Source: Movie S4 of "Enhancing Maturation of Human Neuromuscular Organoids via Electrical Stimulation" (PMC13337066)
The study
The authors grow organoids from human iPSC-derived neuromesodermal progenitors. These self-organise into a neural and a skeletal muscle compartment. Some are trained with repeated electrical pulses; others are left unpaced as controls. The authors compare their structure and movement.

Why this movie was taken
It is one of a set showing organoids of different ages and training histories during test pulses. These are day 40 controls, never trained. Two organoids are in view, the right one cut off by the frame edge. The view looks like plain transmitted light; no fluorescent marker is described. The line is probably WTC-11 with GFP-tagged titin (the caption does not say). A printed label, "Electrical pulse stimulation 1Hz, 10V, 10ms", is absent in the first frame and present in the last; it presumably marks when pulses are on. Scale bar 1 mm. No clock is printed and the frame interval is not given; many frames are repeats. Which region is neural or muscle is not labelled.

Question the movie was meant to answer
Do untrained day 40 organoids move or change shape when electrical pulses are applied, and if so, where and with what timing?

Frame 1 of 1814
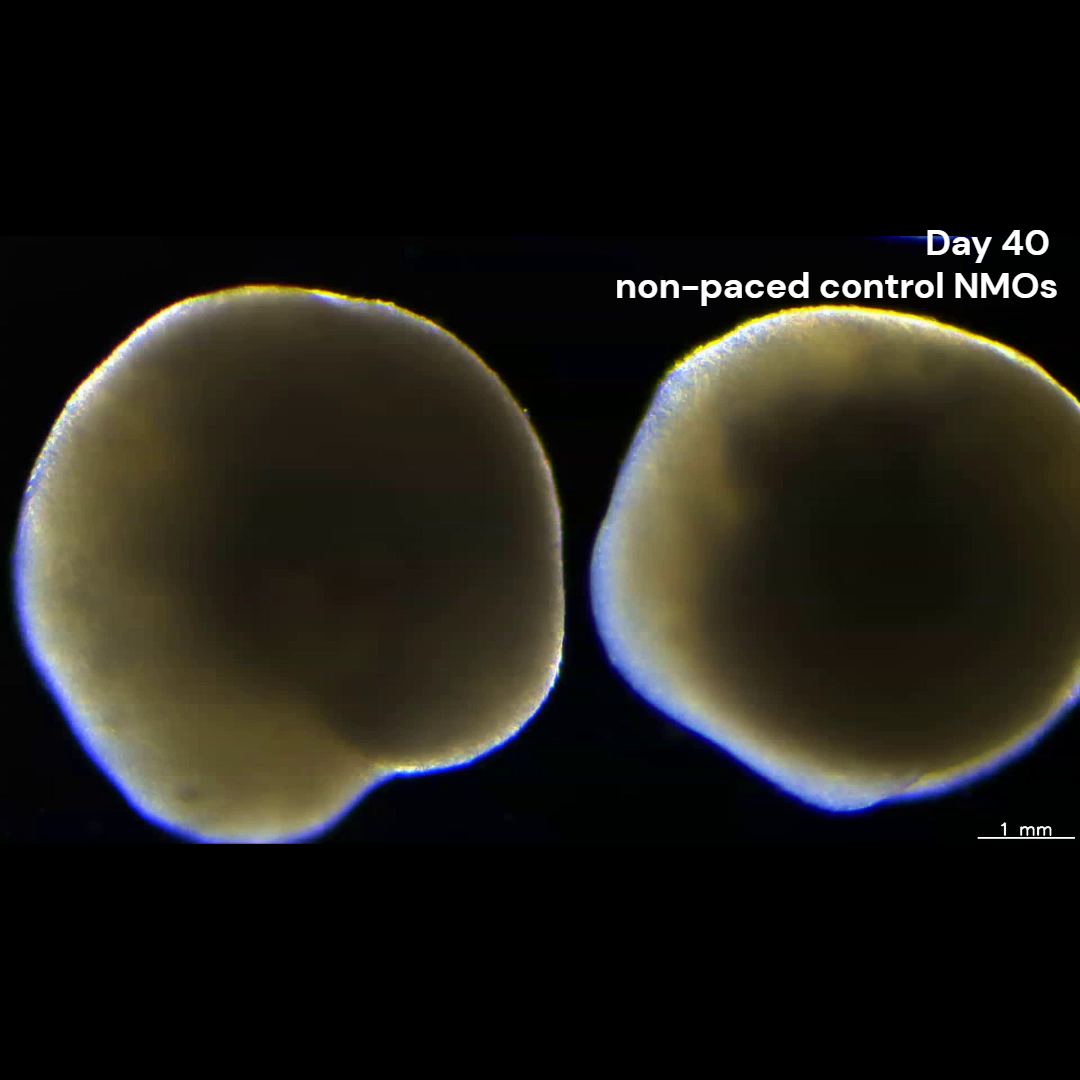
These neuromuscular organoids are human tissues in which neuromesodermal progenitors have produced both spinal-cord-like neurons and skeletal muscle. In such organoids generally, motor axons grow into the muscle and release acetylcholine at neuromuscular junctions; the muscle fibre membrane depolarises, calcium leaves the sarcoplasmic reticulum, and sarcomeres shorten. A field pulse can enter this chain at two points, by firing motor axons or, since 10 ms is long enough, by depolarising the fibres directly. Movement alone would therefore not prove that the junctions work. At 1 Hz, skeletal fibres should have time to relax between pulses, so a competent, connected muscle should give separate twitches locked to the beat. Weak or patchy pulling would suggest immature sarcomeres, few aligned fibres or a stiff load.

Here the pulse label is absent, so the tissue is presumably at rest, though one frame cannot exclude spontaneous twitching. Both organoids are several millimetres across with smooth, intact margins. Each has a dense core that blocks light and a more translucent tissue on one side, which in the fully visible organoid swells into a lobe set off by a notch. This asymmetry fits two segregated compartments, but thickness or a dying, poorly oxygenated core could also darken the centre, so I would not yet assign muscle or neural identity.

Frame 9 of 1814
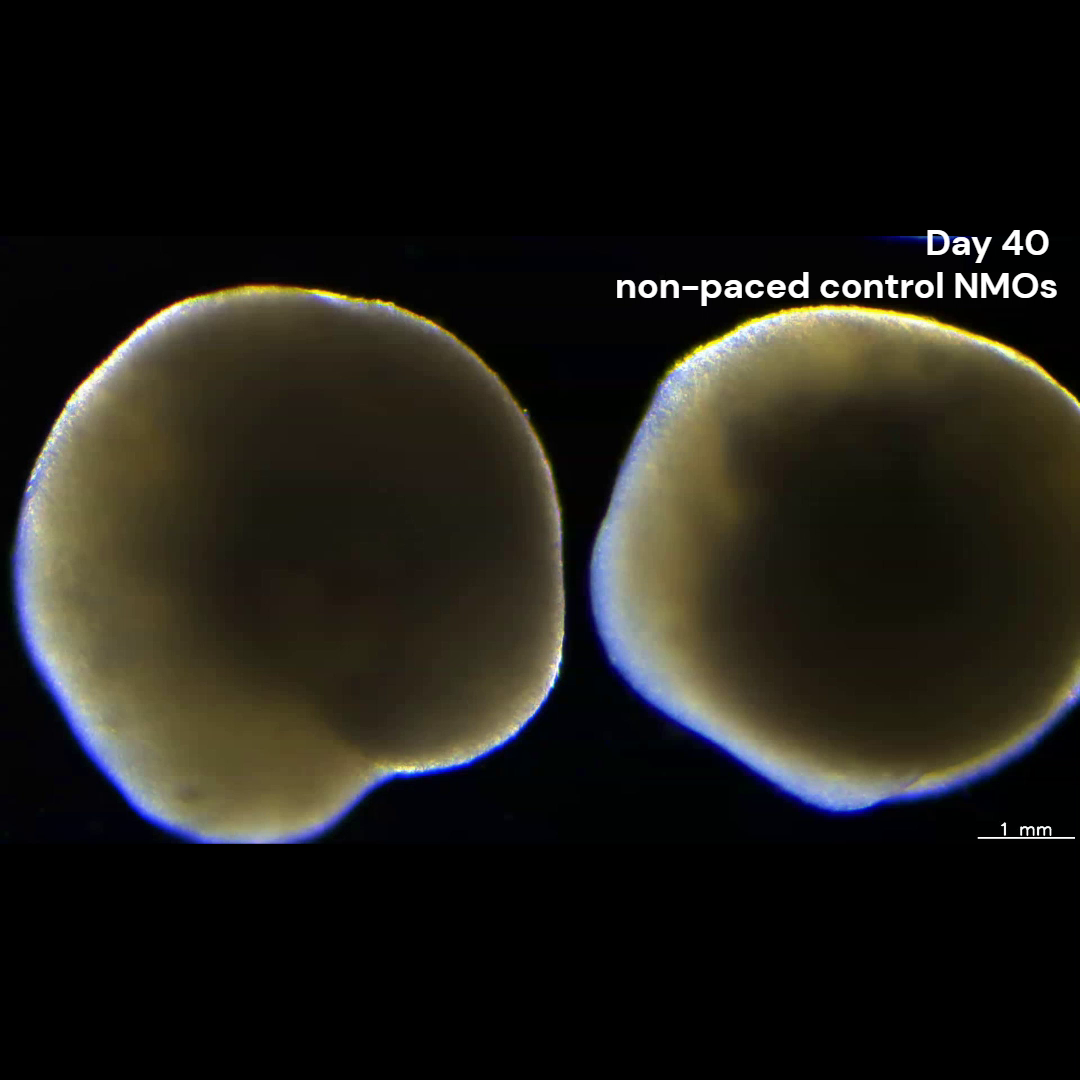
Neither organoid contracts over this short stretch: with the pulse label still absent, the outer margins, the notch beside the translucent lobe and the border of the dense core all keep their positions. Whatever muscle is present is therefore producing no shortening large enough to deform the tissue at this magnification. That fits fibres sitting near their resting potential without synchronous drive from motor neurons, although scattered single-fibre twitches inside a millimetre-scale, opaque tissue could cancel out or stay hidden.

The stillness is weak evidence about spontaneous activity. Only eight frames have passed, some may be repeats, and human neuromuscular organoids that do contract spontaneously can pause between bouts. Its main use is as a baseline: if these margins later shift in step with the pulses, the movement can be compared with this unstimulated state, and drift already looks negligible over this interval.

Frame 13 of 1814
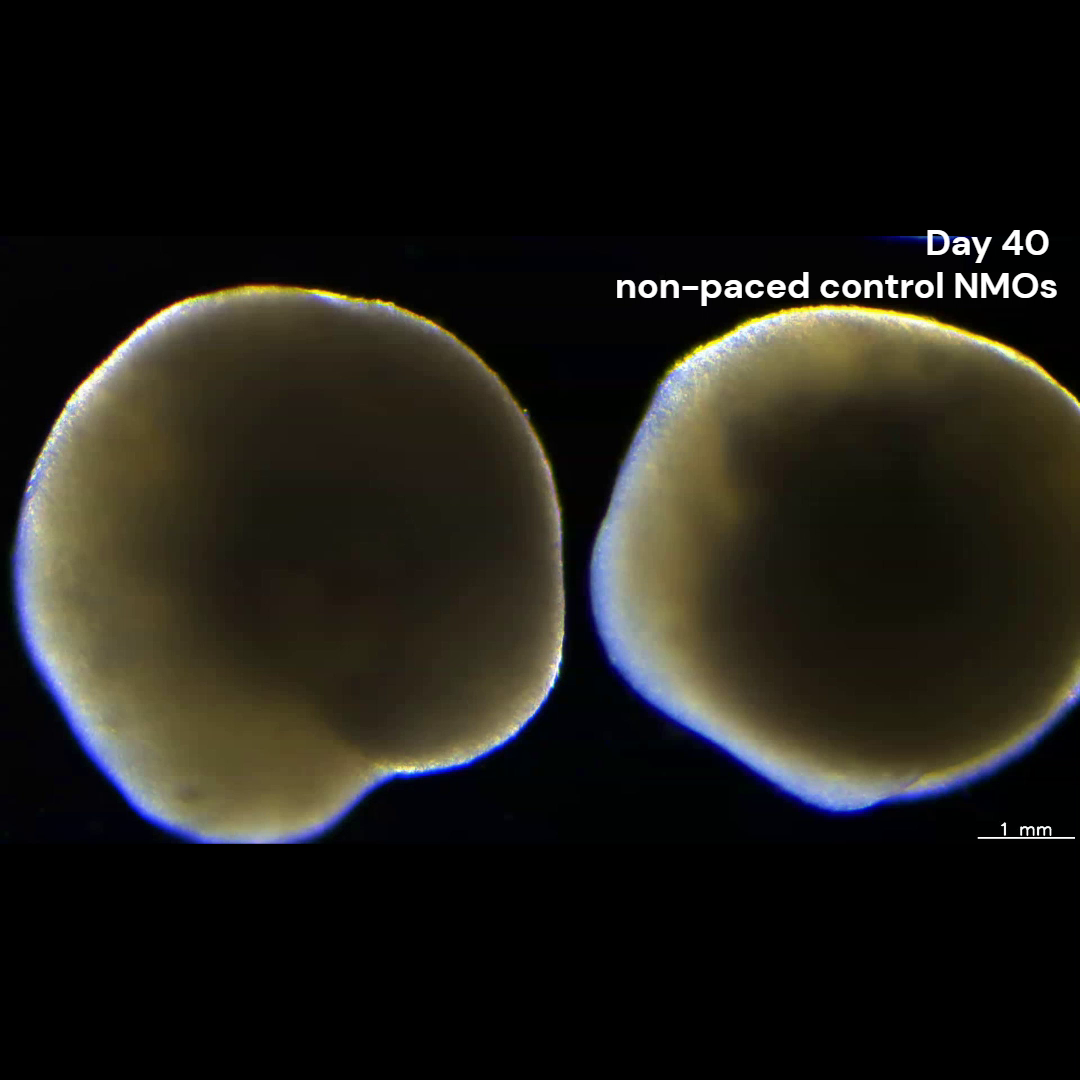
Both organoids stay mechanically quiet. With the pulse label still absent, neither the rim nor the border between translucent tissue and dense core shifts in either one, and the cut-off organoid, checked closely along its upper rim, shows no dimpling or inward pull. The muscle, wherever it lies, is not generating a coordinated twitch large enough to deform the surrounding tissue.

This extends the resting baseline by only four frames, some possibly repeats, so it barely strengthens the case against spontaneous contraction. It also cannot separate silent motor neurons from active ones whose junctions or fibres are too immature to turn firing into visible force. Telling whether the muscle can contract at all will need the pulses, since field stimulation may excite the fibres directly.

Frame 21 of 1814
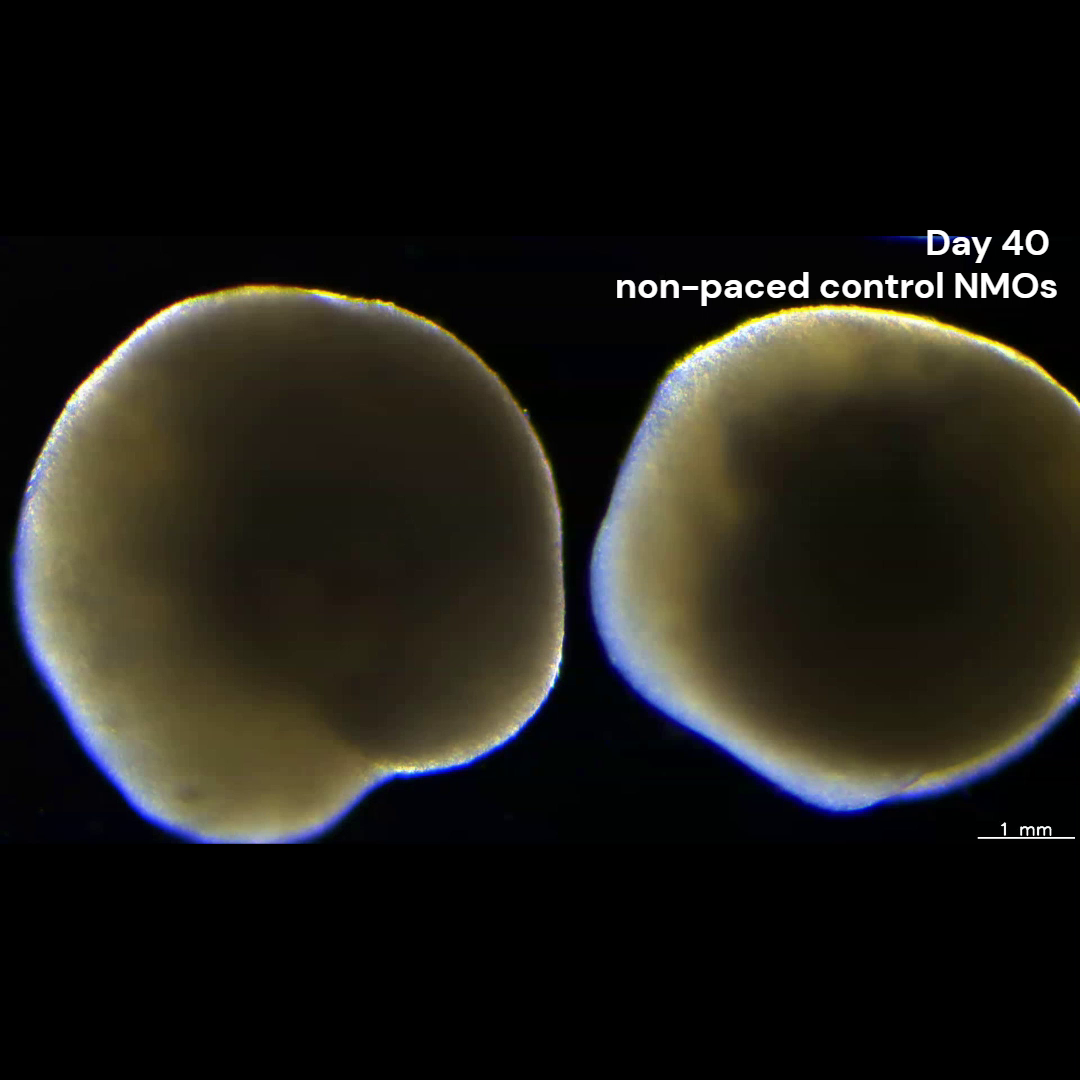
Both organoids remain at mechanical rest, with the pulse label still absent: neither the rims, the notch beside the translucent lobe nor the tongue of translucent tissue that juts into the dense core of the cut-off organoid changes position. That internal border is a useful gauge, because muscle pulling deep in the tissue could distort it even if the outer surface held still, and it shows no such distortion here.

So there is still no sign of coordinated spontaneous contraction in these untrained tissues, over a resting record of only about twenty frames, some possibly repeats. The cause stays open: the motor neurons may be silent, or the fibres may be twitching too weakly or too asynchronously to move the bulk tissue.

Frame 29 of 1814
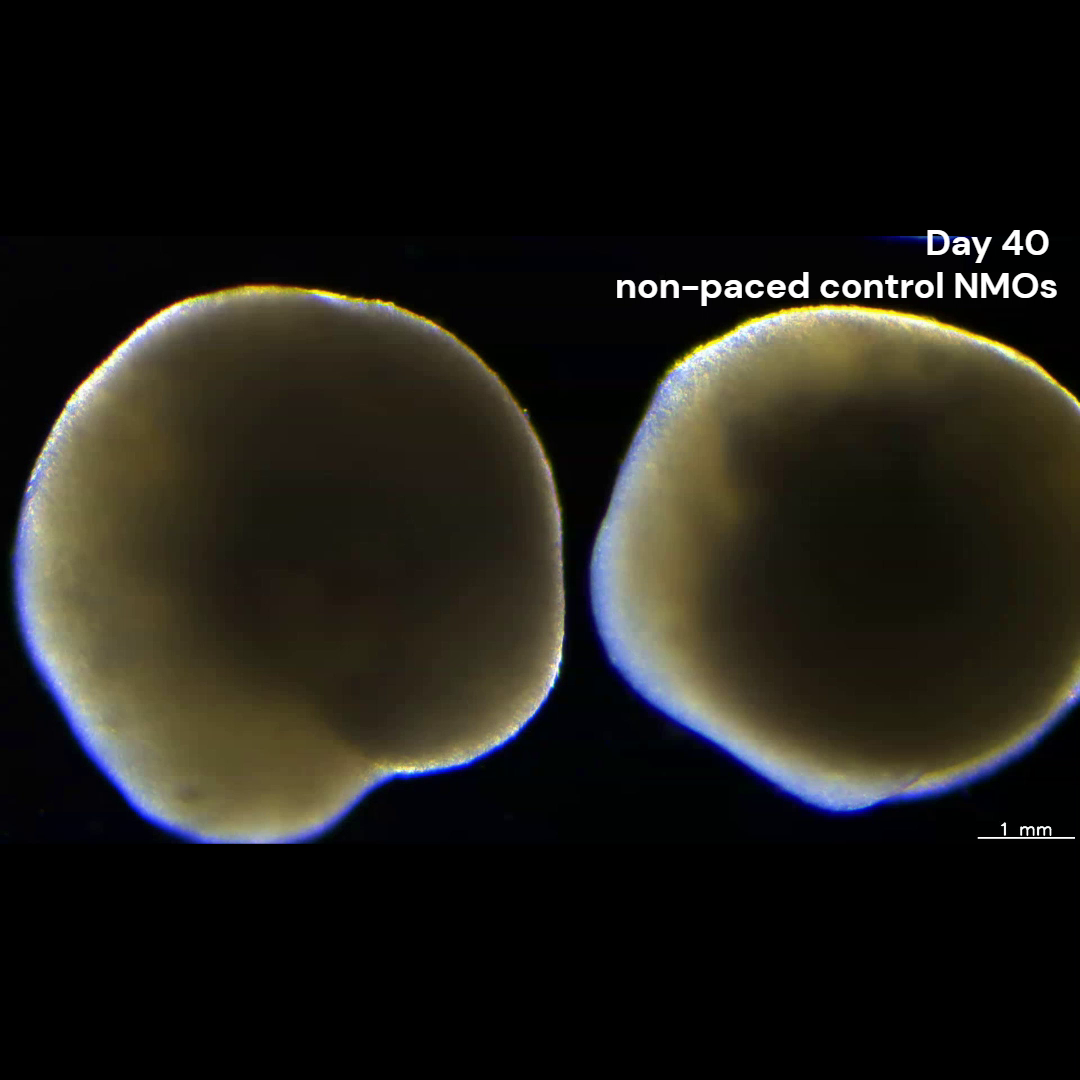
Both organoids remain mechanically silent. With the pulse label still absent, the translucent flank and lobe of the fully visible organoid, checked closely, keep the same outline, and a small dark spot inside the lobe stays at the same distance from the rim. That spot works as a natural marker within the tissue: fibres shortening around it should drag it toward or away from the margin, so its stillness argues against even a local pull in this part of the lobe that leaves the outline unchanged.

The translucent compartment is therefore either non-muscle, or muscle that is not being driven at present; rest alone cannot separate these. The record is still under thirty frames, possibly with repeats, so it serves as a steady reference for the pulses and not as proof that these untrained organoids lack spontaneous activity.

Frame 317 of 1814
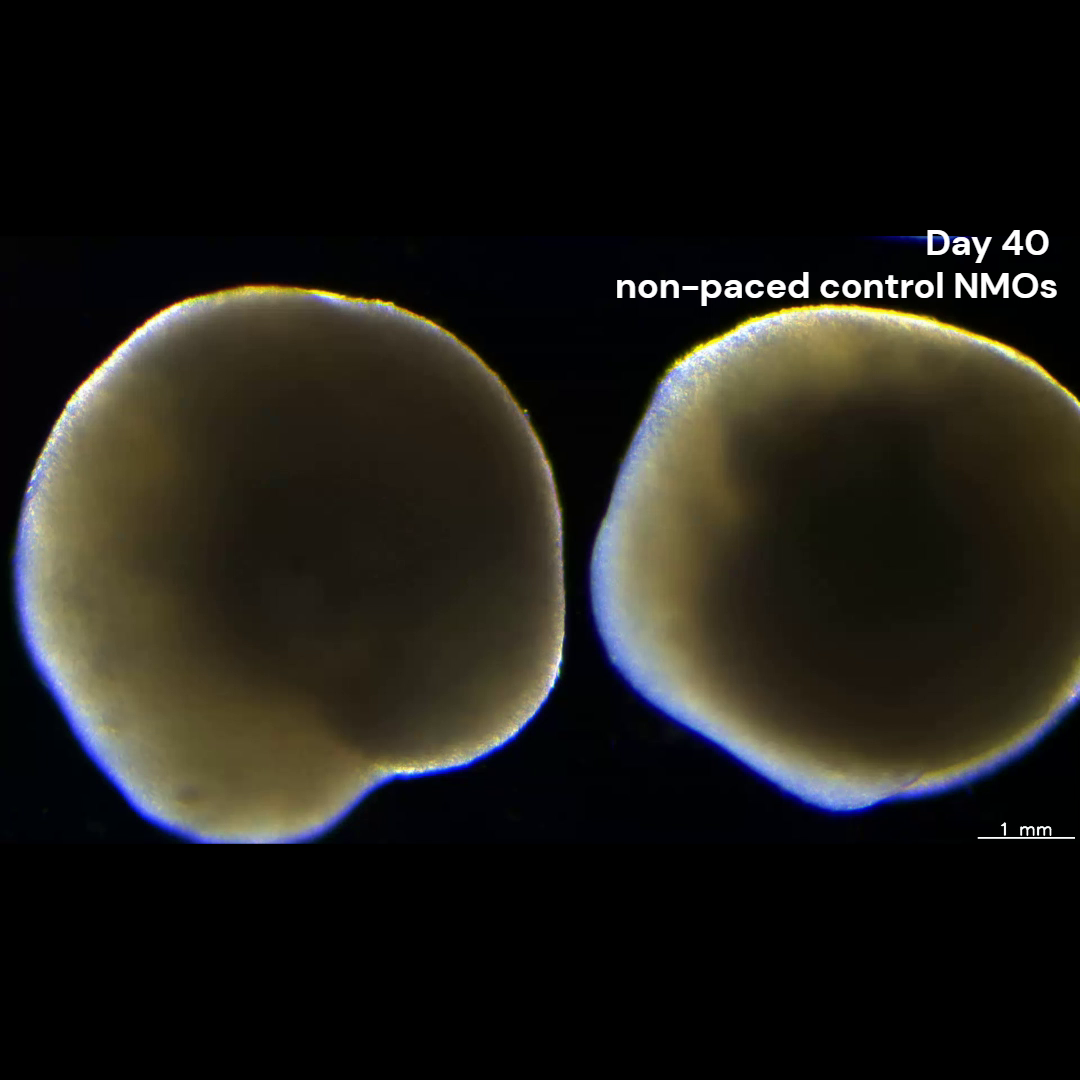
Both organoids are still mechanically at rest, now almost 300 frames later and with the pulse label still absent. The dense tissue of the fully visible organoid, from its flank facing the neighbour round to the notch, keeps its outline, and the gap between the two organoids is unchanged. A sustained contracture would have narrowed or dented the tissue, and fluid uptake or collapse would have changed its size. Neither is seen, so any resting tension in the muscle appears steady.

The last stretch, sampled every few frames, shows no rhythmic pull above flicker. This strengthens the earlier baseline: these untrained organoids show no large, frequent spontaneous contractions. Rare or brief twitches could still fall between the sampled moments, and repeated frames may shorten the real observation time. Quiet motor neurons, or firing that the junctions and fibres cannot yet turn into visible force, both remain possible.

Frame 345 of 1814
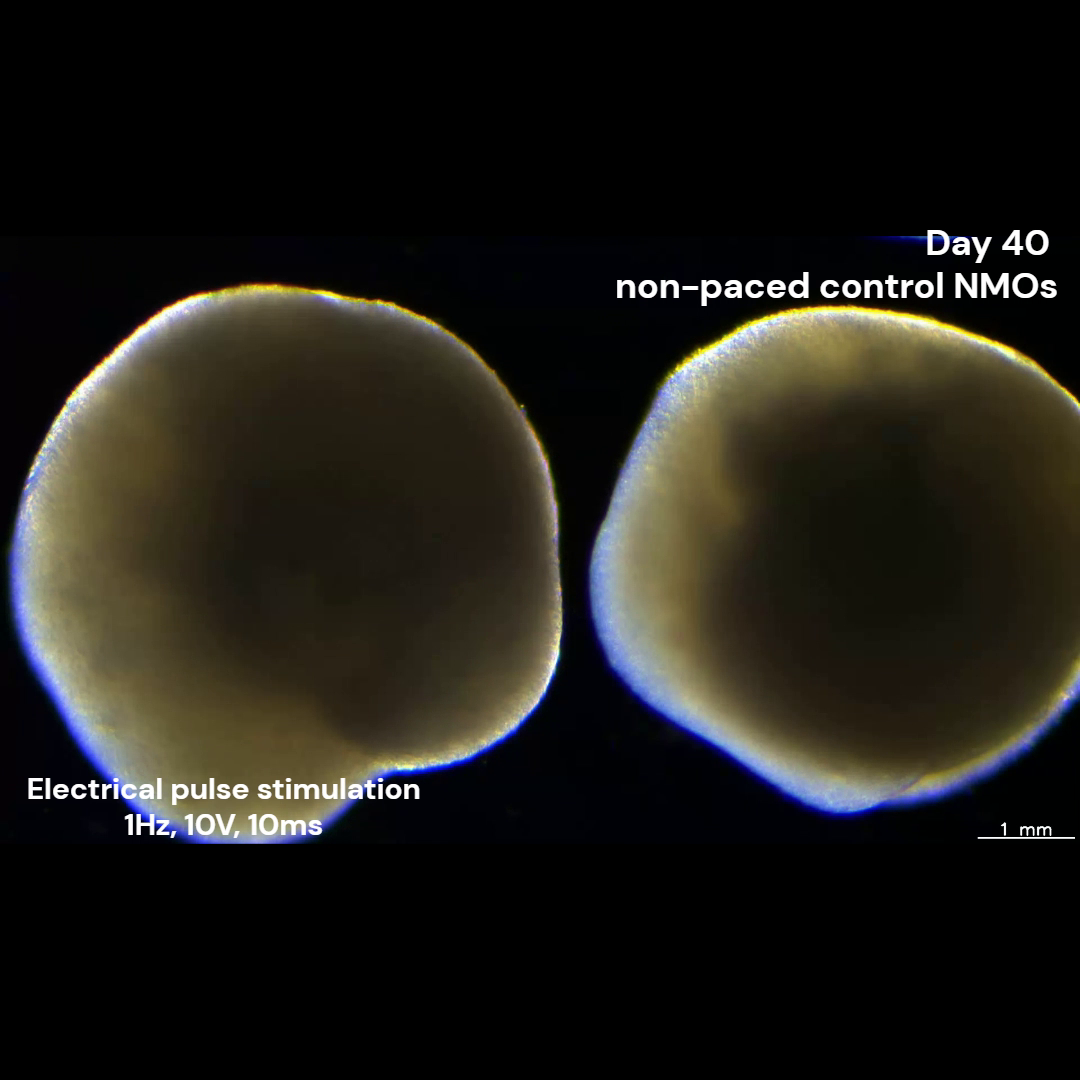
Both organoids start to move under the pulse label, which has come on by about frame 325. They stay at rest until about frame 337, then most of the shift happens within eight frames. In the fully visible organoid the dense tissue's notch-side edge rises by about 60 µm, the outer translucent flank moves out by about 37 µm and the flank facing the neighbour draws in by 28 to 46 µm. The cut-off organoid moves as well, but in a different direction: its lower facing flank and base shift outward by about 20 µm. Opposite directions in the two tissues rule out a shift of the whole view.

Part of this is tissue sliding or tilting, because opposite flanks move the same way, but the shape changes too. The dense region shortens by roughly 1% between upper rim and notch side, while the organoid widens slightly across its lower part. Tissue keeps nearly constant volume, so muscle shortening along one axis would push it out along the other, as seen here. Pulse-excited fibres are therefore plausible, though fluid motion or electrode effects could also push loosely resting tissues. Relaxation after each pulse would favour twitches; none is seen yet. The label need not mark the first pulse exactly, so I cannot read a response delay.

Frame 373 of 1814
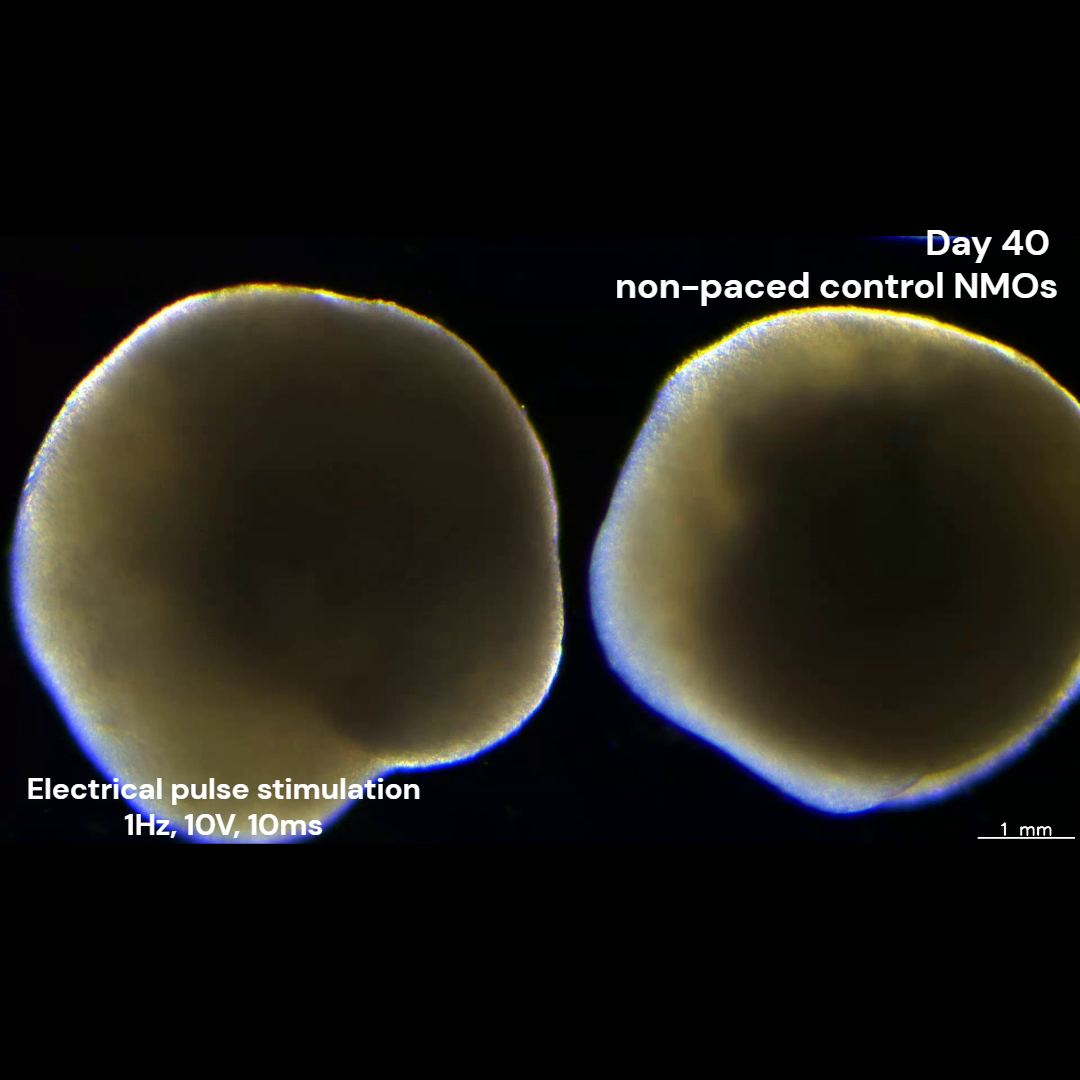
The fully visible organoid reaches its greatest displacement and then partly recoils, as muscle would after a twitch. At about frame 353 the notch-side edge of the dense tissue stands some 65 µm above rest and the outer translucent flank about 50 µm out. By frame 369 the notch-side edge has fallen back by about 26 µm, the lower facing flank by about 30 µm and the outer flank by about 18 µm. The cut-off organoid follows on the same schedule with a weaker recoil, about 6 µm at its lower facing flank. By frame 373 the notch-side edge is rising again.

A pull of about 16 frames and a recoil of similar length is what contraction and relaxation would give: calcium is pumped back into the sarcoplasmic reticulum, cross-bridges let go and stretched tissue springs back. More than half of the displacement remains, so the recoil is incomplete. Residual tension in slowly relaxing immature fibres, or a passive slide of the organoid on its support, could hold the offset. One cycle does not yet show that the tissue follows the pulses, and pushed fluid could also rock both organoids together.

